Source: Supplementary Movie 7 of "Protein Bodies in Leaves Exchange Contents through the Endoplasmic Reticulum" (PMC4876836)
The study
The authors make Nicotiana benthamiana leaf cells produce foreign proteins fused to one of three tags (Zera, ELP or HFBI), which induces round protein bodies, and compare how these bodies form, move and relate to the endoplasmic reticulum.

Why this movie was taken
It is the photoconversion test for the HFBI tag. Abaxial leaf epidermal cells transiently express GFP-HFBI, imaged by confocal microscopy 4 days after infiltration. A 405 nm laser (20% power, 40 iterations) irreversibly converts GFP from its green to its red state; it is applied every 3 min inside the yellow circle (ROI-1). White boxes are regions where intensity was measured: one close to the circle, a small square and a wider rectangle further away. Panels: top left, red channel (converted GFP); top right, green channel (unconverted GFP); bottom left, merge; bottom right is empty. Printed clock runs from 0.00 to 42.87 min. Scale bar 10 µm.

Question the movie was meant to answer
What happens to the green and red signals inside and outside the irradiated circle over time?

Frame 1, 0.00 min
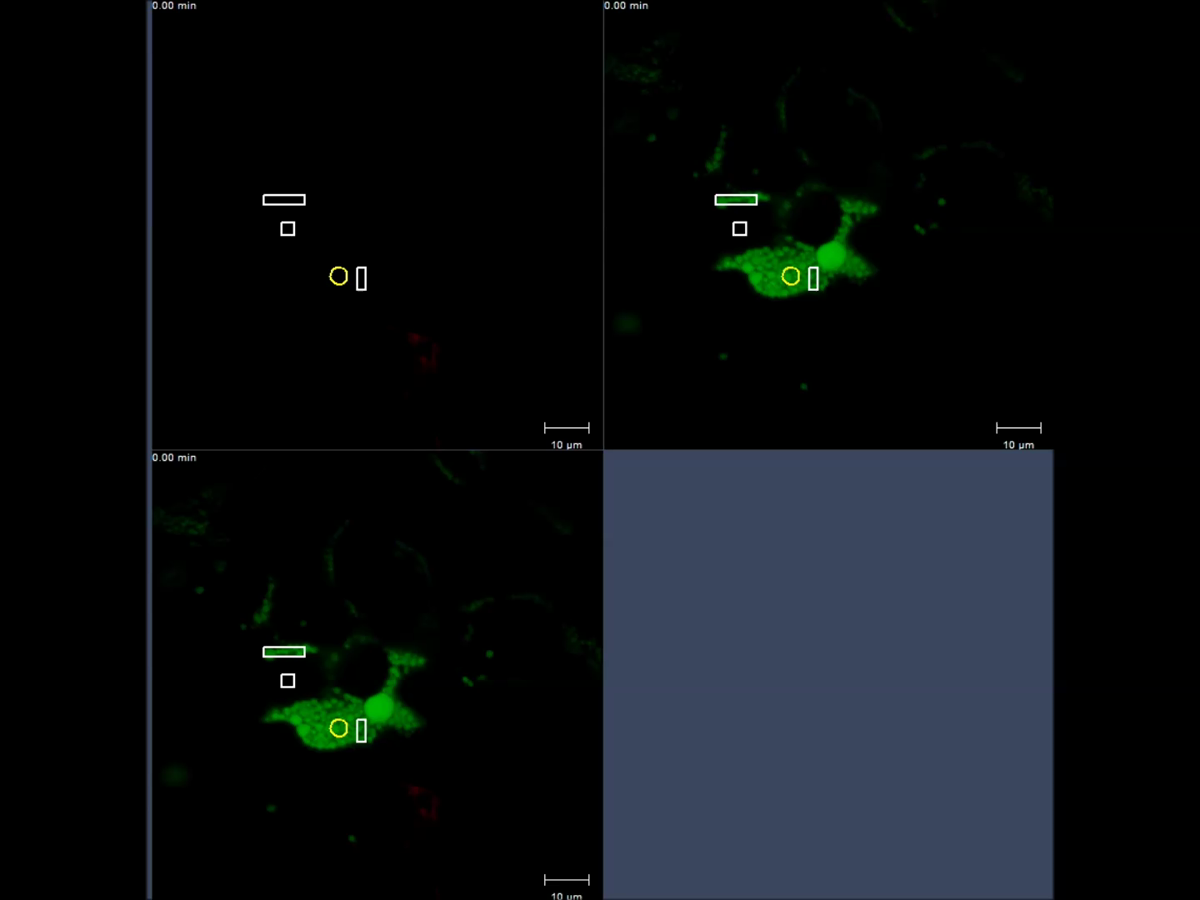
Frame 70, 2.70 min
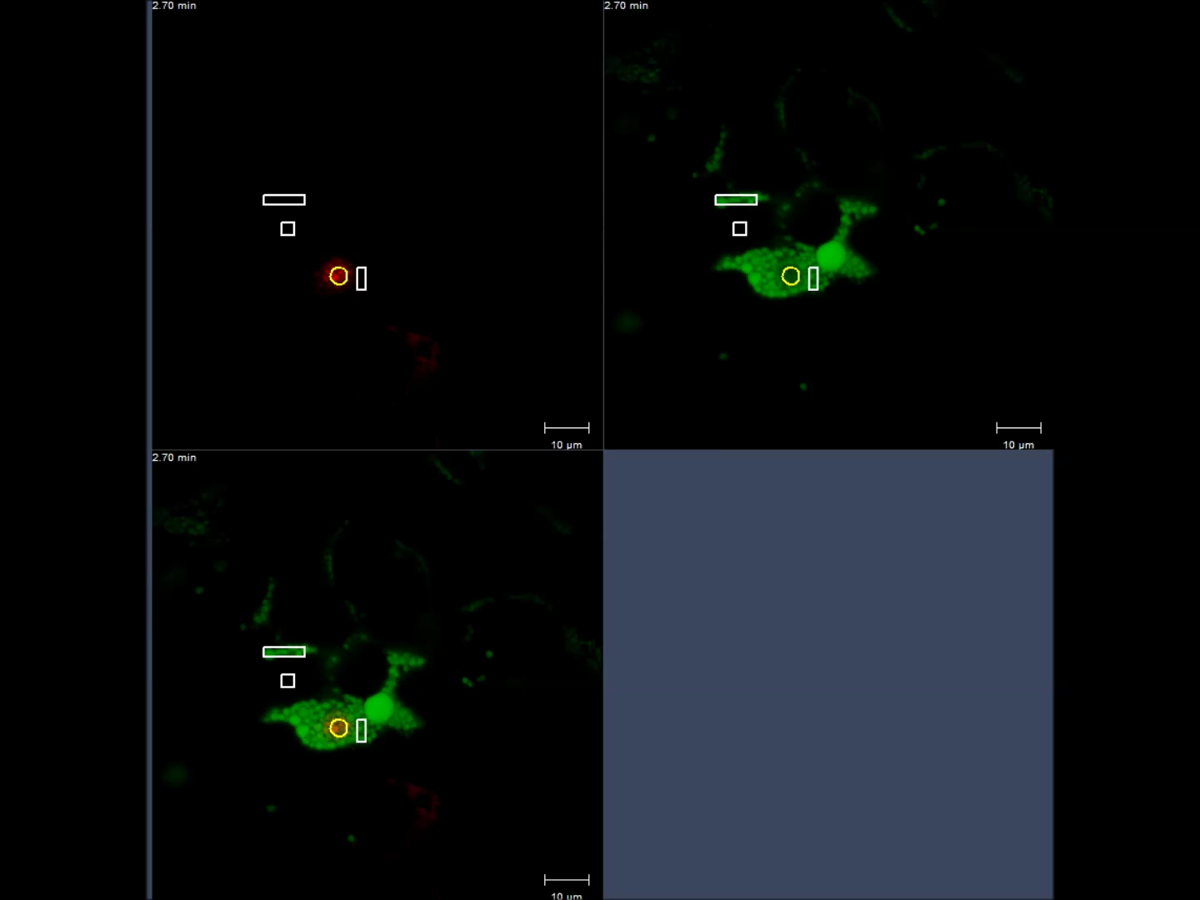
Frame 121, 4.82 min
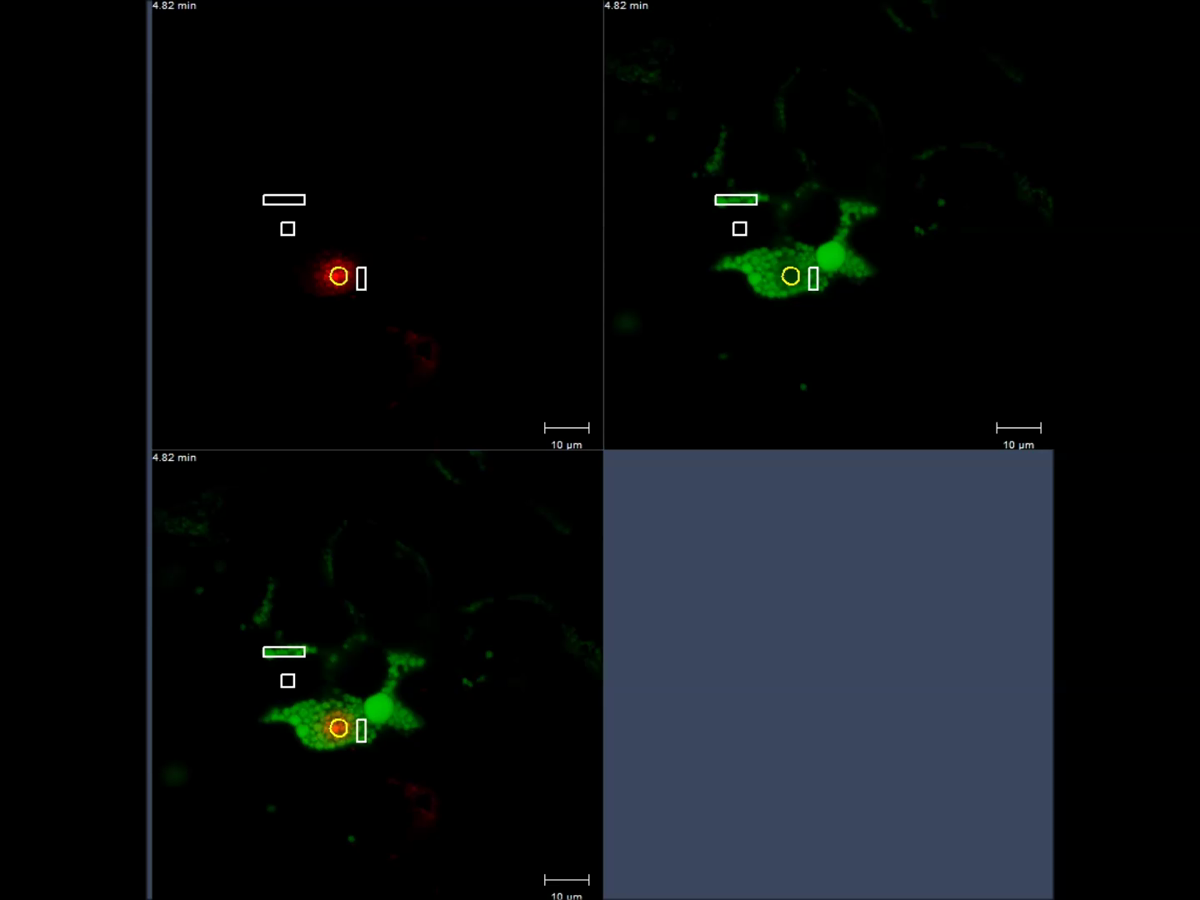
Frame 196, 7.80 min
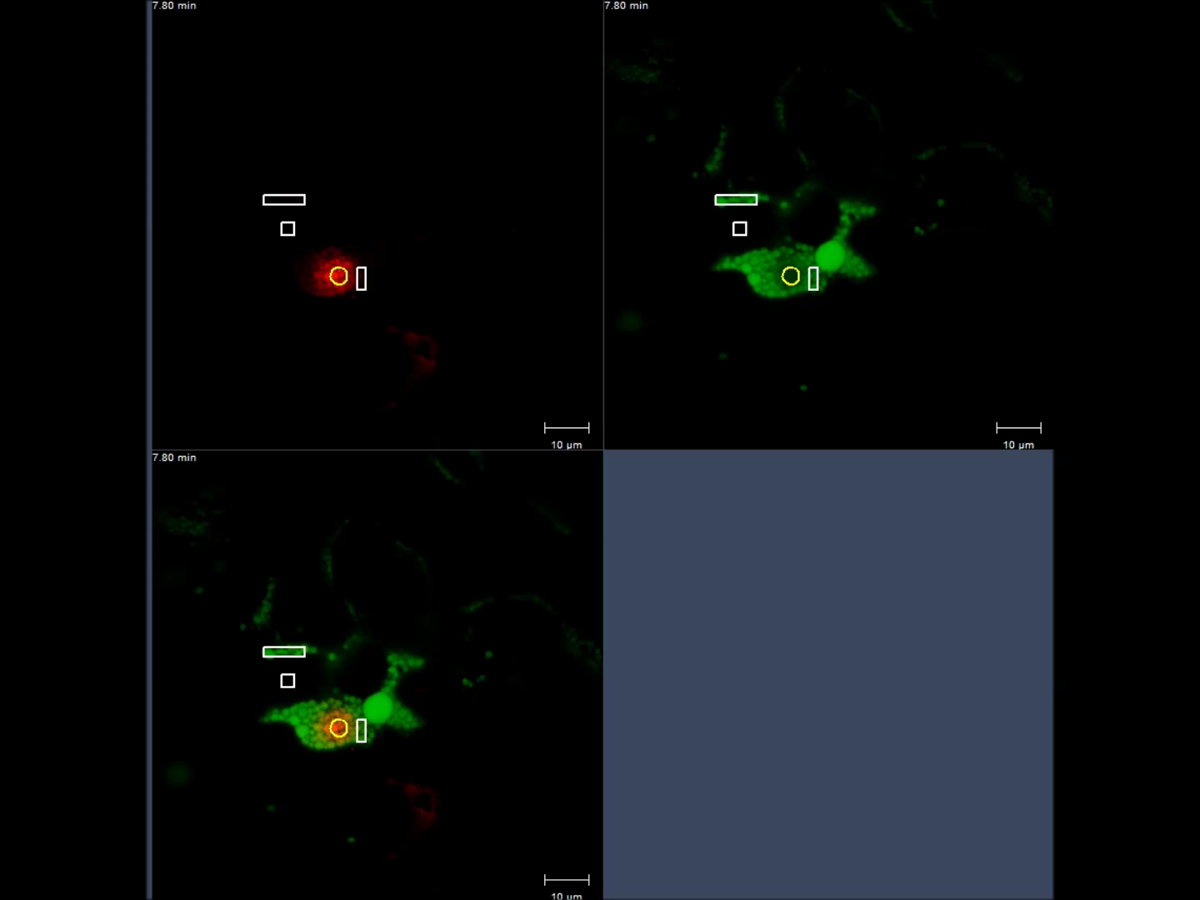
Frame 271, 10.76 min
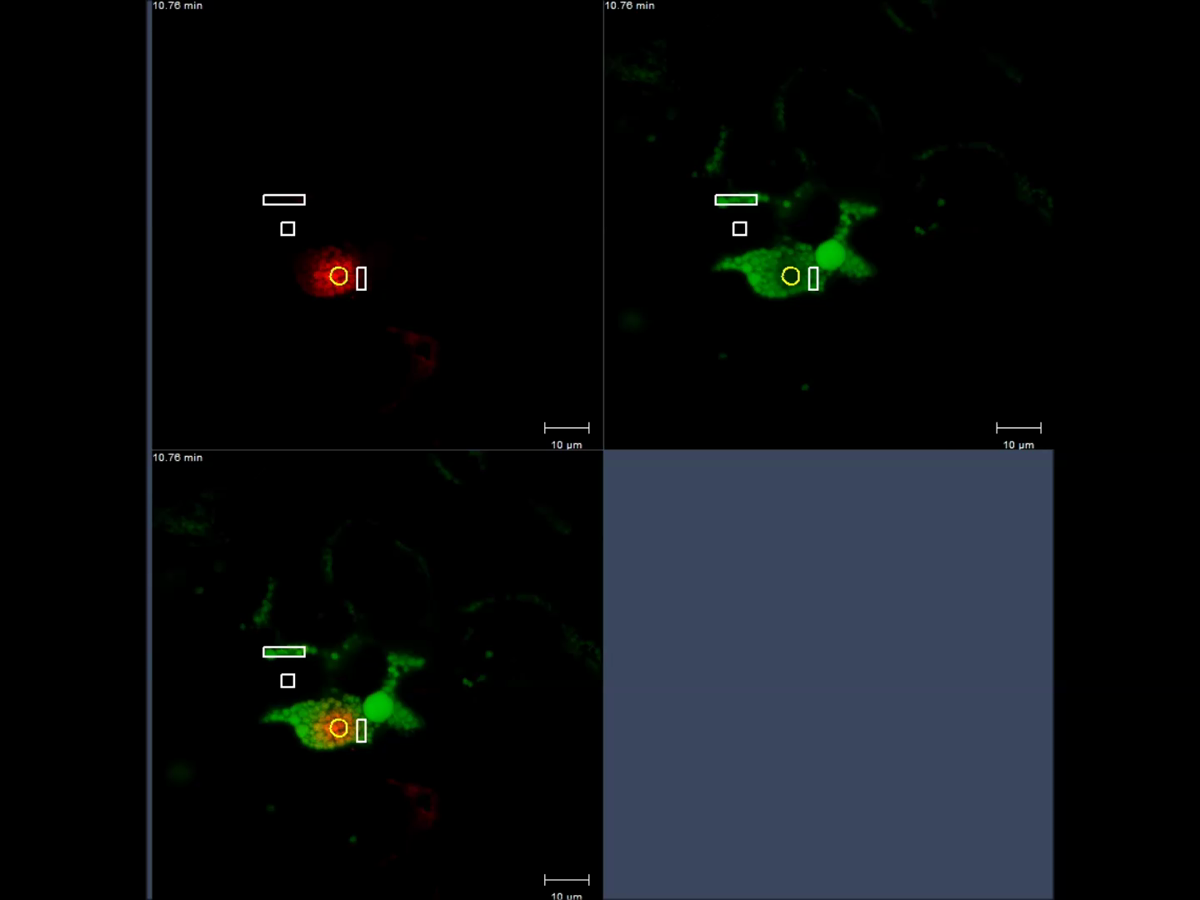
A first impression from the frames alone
The first pulse labels the flank far less than the second and later pulses, though the flank then holds the most unconverted GFP-HFBI. Seen: the kymograph line is almost dark after the first pulse, gains a clear step at the second, and gains comparable or larger steps later. The first pulse had already halved unconverted signal in the circle. Inference: stray 405 nm light acting on unchanged substrate should give its largest flank step first, so constant scatter alone fits poorly. Possible causes: (1) bodies near the circle must first fill before converted protein passes outward in quantity; (2) early pulses prime GFP or use up a local redox partner, so later pulses convert more efficiently; (3) a display threshold hides the first small gain; (4) pulse dose or focus changed. Cause 3 is the simplest and must be excluded first.

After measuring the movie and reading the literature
Missing first red step is display clipping
In the movie, the first violet-light pulse seems hardly to redden protein bodies away from the circle, but the paper's own intensity plots of that same cell show a first red step about as large as the second, and the movie's display cuts off the dim range in which it lies.

GFP-HFBI fills a packed mass of protein bodies, and repeated violet pulses in a small circle turn some of it red. The first reader saw the tip-side flank hardly redden at the first pulse but step up at each later one, and took this as evidence against stray light, which should label the flank most when unconverted protein is most abundant.

First, what could not be done: raw data for that exact flank are not available. The direct proof comes from two other boxes in the same cell.

The pattern is in the movie's pixels. Between 24 and 30 px from the circle centre displayed red steps are 1.6, 19.5, 26, 25 and 33; beyond 30 px the first is zero. But there the displayed pixels sit at zero after pulse 1. Among 95 bright pixels closer in, the first step is 85 against 90.

The authors' plots contradict a real deficit in 2 of 2 boxes. Fig. 5Q gives the near box: red starts at about 12 and rises by 11, 13 and 14, whereas the movie shows 0, 3 and 9. Fig. 5S gives the far box: 7.5, 7.8 and 7.8, with nothing in the movie at the first two. The movie loses nearly everything below roughly 25-35 plotted units, which contains the whole first step. Through that curve, the tip-side ring gives about 15, 18 and 22 (inference). Fig. 5E and 5H also show a faint halo over the flank.

A positive control agrees. In the ELP movie a flank ring steps by 22.5, 27, 26, 26, 23 and 24. Subtracting an artificial floor of 25 turns this into 3, 21, 25, 25, 23 and 24, the reported pattern. Purified GFP under successive doses shows no priming.

Against a fully flat picture, near-box steps grow from 11 to about 20 as green falls. This is not explained by the floor. Net gain per cycle does not grow (12.9, 10.2, 10.8, 14.0, 10.8 ...), because red is increasingly lost between pulses. Bleaching, other focal planes, light-free change of the red form or drift could contribute; none was tested.

The correction matters the other way too. About three quarters or more of each later flank step is present within about 5 s at every tip-side distance measured, which suits stray or out-of-focus light as well as fast transport. These movies cannot separate them; fixed tissue would.

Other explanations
1. Bodies near the circle must fill before passing red outward (about 2% as cause of the missing step). Against: ROI-4, the far box, already steps by 7.5 at pulse 1; no delay in Movie 9. For: the slow growth of ROI-2 steps would fit a weak version of it.
2. Priming of GFP or loss of a redox partner (about 2%). Against: bright pixels take a nearly full first step, and the circle's first step is its largest. Purified EGFP under successive 405 nm doses fits 1-exp(-at), so its first gain is largest (PMC4493561 Fig. 2d legend). Not tested in the ER of these cells; the slow growth of step over green would fit a weak version.
3. Pulse dose or focus change (about 1%). The largest green drop in the circle is at pulse 1 (-60, then -25), so that pulse was not weak. Clock gaps look constant, but they are interpolated.
4. Stray or out-of-focus 405 nm light as a source of flank steps: NOT excluded, since the reader's argument against it fails. About 75-80% of the step is present in the first decoded frame after the pulse (about 5 s) at every tip-side distance measured, 18-55 px; it peaks within about 0.4 min and then usually falls (mean of pulses 4, 6, 7, 8). Against pure scatter with constant dose: ROI-2 steps grow while green falls. Fixed tissue, the needed test, is not in the paper's movies.

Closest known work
PMC4876836 (source, opened): same cell; Fig. 5Q/S plot the first step outside the circle and contradict the claimed deficit. Nothing is left as new in the claim.
PMC4493561 (opened, passages): purified EGFP under successive 405 nm doses rises as a saturating exponential; differs in being in vitro and inside the lit region.
PMC7405548 (opened, passages): red forms made under low oxygen change and partly decay without light; bears on red loss between pulses, not on the first step.
PMC5425386 (opened, passages): restates the exchange model; no per-pulse analysis in the passages read.
Display clipping is a generic imaging artefact; one search found no specific paper.

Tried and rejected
Codec or spliced frames: the deficit tracks displayed dimness by ring and pixel. Movie step divided by movie green: not used, as both channels are display-scaled; plotted values used instead. Late ROI-2 in the movie (after about pulse 10): not used, since green there falls as the mass edge withdraws. Inner rings late in the movie approach 255 and are not read as shrinking steps. A first pulse detector for Movie 9 near the circle was unreliable (saturation); pulse frames were then set at the same 75-frame spacing and checked against the 22-32 px trace.

